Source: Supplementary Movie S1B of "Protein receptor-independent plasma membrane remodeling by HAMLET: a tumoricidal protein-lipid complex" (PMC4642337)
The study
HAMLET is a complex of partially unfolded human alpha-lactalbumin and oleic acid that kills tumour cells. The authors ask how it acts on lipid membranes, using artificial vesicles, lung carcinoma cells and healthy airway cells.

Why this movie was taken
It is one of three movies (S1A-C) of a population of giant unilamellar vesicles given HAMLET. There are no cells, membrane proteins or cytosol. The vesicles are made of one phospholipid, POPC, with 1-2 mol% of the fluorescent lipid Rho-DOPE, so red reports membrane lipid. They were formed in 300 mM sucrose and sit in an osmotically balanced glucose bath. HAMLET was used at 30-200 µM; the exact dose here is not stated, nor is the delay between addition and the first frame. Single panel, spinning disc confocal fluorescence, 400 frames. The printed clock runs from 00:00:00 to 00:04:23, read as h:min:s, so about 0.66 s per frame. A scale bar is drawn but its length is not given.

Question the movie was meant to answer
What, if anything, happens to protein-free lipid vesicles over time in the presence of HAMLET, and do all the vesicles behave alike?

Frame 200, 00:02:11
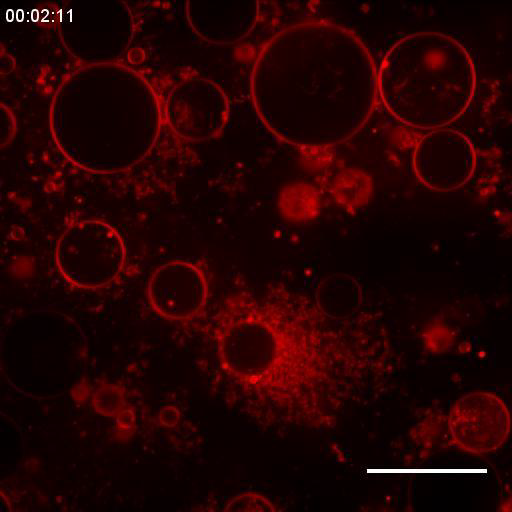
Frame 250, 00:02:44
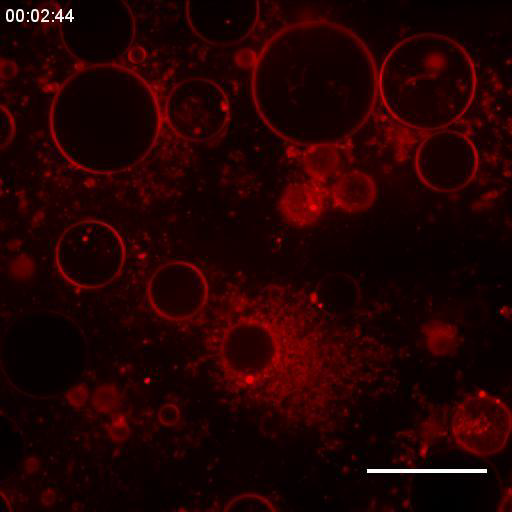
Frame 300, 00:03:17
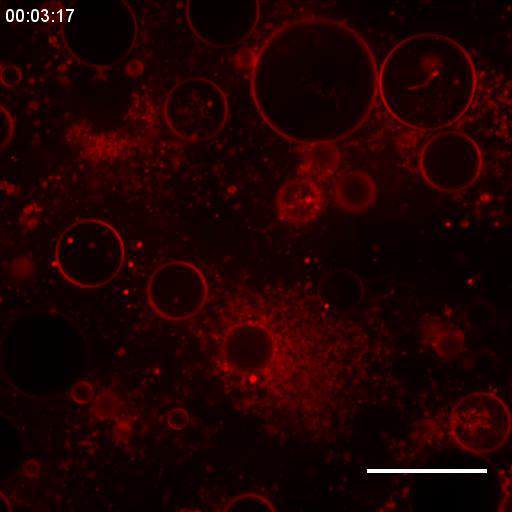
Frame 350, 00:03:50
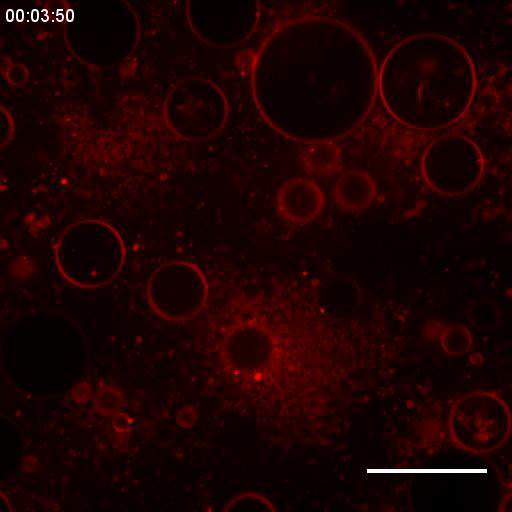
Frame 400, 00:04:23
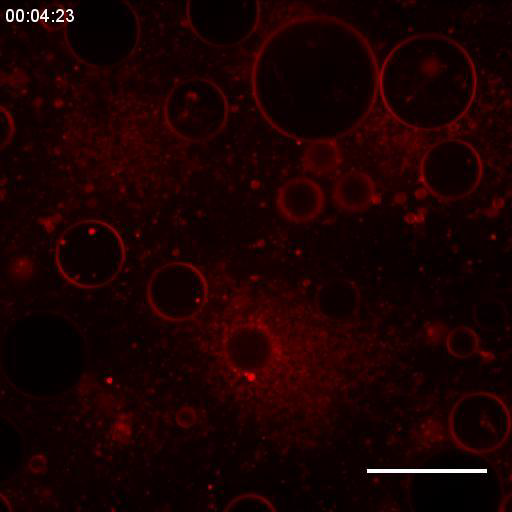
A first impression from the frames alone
A ruptured vesicle becomes a fringe-like net instead of resealing. Seen: the rim is intact at 3:08 and gone by 3:09. Crumpled membrane on one side loosens into a granular cloud by 3:17 and a wide haze by 3:50, with no large daughter vesicle. Known: open bilayer edges are costly, so pores in pure POPC usually reseal or fragments close up. Inference: line tension may be lowered, or high curvature favoured, so that suddenly freed bilayer takes the form the fringed vesicle reached slowly. The cloud remains over the former footprint for about a minute, so it may be partly a connected network rather than free small vesicles; the notes favour dispersal. Only one rupture is seen.

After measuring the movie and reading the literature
A HAMLET-treated vesicle bursts into a membrane cloud
One smooth, steady lipid vesicle burst within about two-thirds of a second and left a slowly spreading cloud of membrane with no resealed vesicle in view, an outcome the source paper already pictures and labels 'Collapse'.

The test that would settle the cause is missing: no untreated POPC vesicle is seen to rupture, so failed resealing cannot be assigned to HAMLET from these films. The companion film also speaks against a general rule, because one of the two clear ruptures I found did reseal.

What is seen is one event in S1B. A large clear vesicle keeps a radius of 54.3-54.8 pixels for three minutes. Between frames 287 and 288, 0.66 s, its rim disappears and a bright crescent lies on the lower right. It is the strongest abrupt change in the movie. The crescent loosens into a granular cloud, half-maximum area rising about fivefold in 40 s. No daughter appears in this plane. The observation is confirmed.

Whether the cloud is a net is unresolved. Its texture changes within seconds, unlike an intact vesicle, so a static patch on glass is unlikely; but it behaves like both the slow fringe and the free medium. It spreads more slowly than crudely tracked puncta at first, yet late values approach theirs and the fits worsen. Signal retention includes earlier haze and is not a mass balance.

In S1C, filmed faster, a vesicle opens across much of its lower side, bright crumpled material grows at both receding edges, and about one second later a smaller vesicle closes. About 29% of the area remains, assuming spheres. S1A shows fast fringing and shrinkage without a visible gap. The three component controls showed no collapse in sampled frames, but they cannot test resealing.

The likeliest reading is a burst whose bilayer is turned into small curved structures at the pore edge. The authors propose curvature from inserted oleate and protein; lowered edge tension is my inference. Charged vesicles give the same two fates, complete burst into tubules or partial burst leaving a smaller vesicle, while neutral POPC reseals. Asymmetrically oxidised vesicles also explode with tubules or bright rims.

The outcome is already in the source: Figure 2A(ii), labelled Collapse, shows an intact vesicle becoming a loose network, and the text links leakage to collapse of the whole vesicle. Movies S5-S7 behind that figure were not opened, as the movie allowance was spent. What remains is small: one HAMLET-treated vesicle resealing after losing most of its area, unremarked in what I read. Porating POPC vesicles with and without HAMLET at high frame rate would test it.

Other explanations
Rivals concern different steps and are not all exclusive.
1. Adhesion and spreading on glass, about 5%. Against: cloud lies in the plane of neighbouring rims and its texture changes within seconds. For: chamber contacts were not imaged.
2. Drift out of focus, about 2%. Against: steady radius and position, sharp neighbours, new bright crescent.
3. Remnant mainly free small vesicles rather than a tubule net, about 40%. For: texture equals free medium, late D 4.6-4.8 px2/s approaches puncta 5.4-6.9. Against: early D only 2.0-2.7. Unresolved.
4. Partial burst with a daughter outside the plane, about 15%. For: S1C did this in plane. Against: none visible in S1B.
5. Very fast ordinary tubulation without a macropore, about 10%. For: S1A fell from radius 102 to 48 px by frame 40 with no visible gap. Against: S1B rim vanished in one frame.
6. Trigger is light, osmosis or neighbour contact rather than HAMLET: undetermined. Controls showed no burst but exposure and medium are not matched.

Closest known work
Nearest: source PMC4642337 (opened), Fig. 2A(ii) Collapse, same system and end state; no discussion found of pores or failed resealing.
Nearest mechanism: PMC8188222, Lira 2021 (opened). Same: complete burst into mobile tubular network within a few hundred ms, and partial burst leaving a smaller tubule-bearing vesicle. Differs: POPG-containing membranes, electric pulse or detergent. Neutral POPC resealed fully there, which supplies the comparison missing here, under other conditions.
PMC11481189, Malik 2024 (opened by keyword): asymmetrically oxidised DOPC GUVs explode with edge tubules or bright curled rims, or reseal. Same: outcomes. Differs: light-driven oxidation.
PMC2826418 (opened by keyword): HAMLET binds GUVs and makes liposomes leak; no macropore dynamics in the passages returned.
PMC10919074 (not opened; abstract only): charge asymmetry destabilises porated GUVs.
Left as new: only that S1C shows a HAMLET-treated vesicle resealing with large area loss, n = 1.

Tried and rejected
Texture correlation as a connectivity test: did not discriminate. Threshold second moment as spread rate: background dominated, replaced by blur matching, which itself fits poorly after about 37 s. Puncta linking: crude. Badly seeded radius fit in a check, replaced by a check. Micrometre conversion: bar length not given, plausible magnifications disagree. Abrupt-change scan of S2: dominated by early field movement and frame skipping, not used as evidence of absence. Glass spreading, focus loss and repeated frames: judged unlikely or excluded. Not run: partial bleaching, edge tension, matched POPC poration, Movies S5-S7.

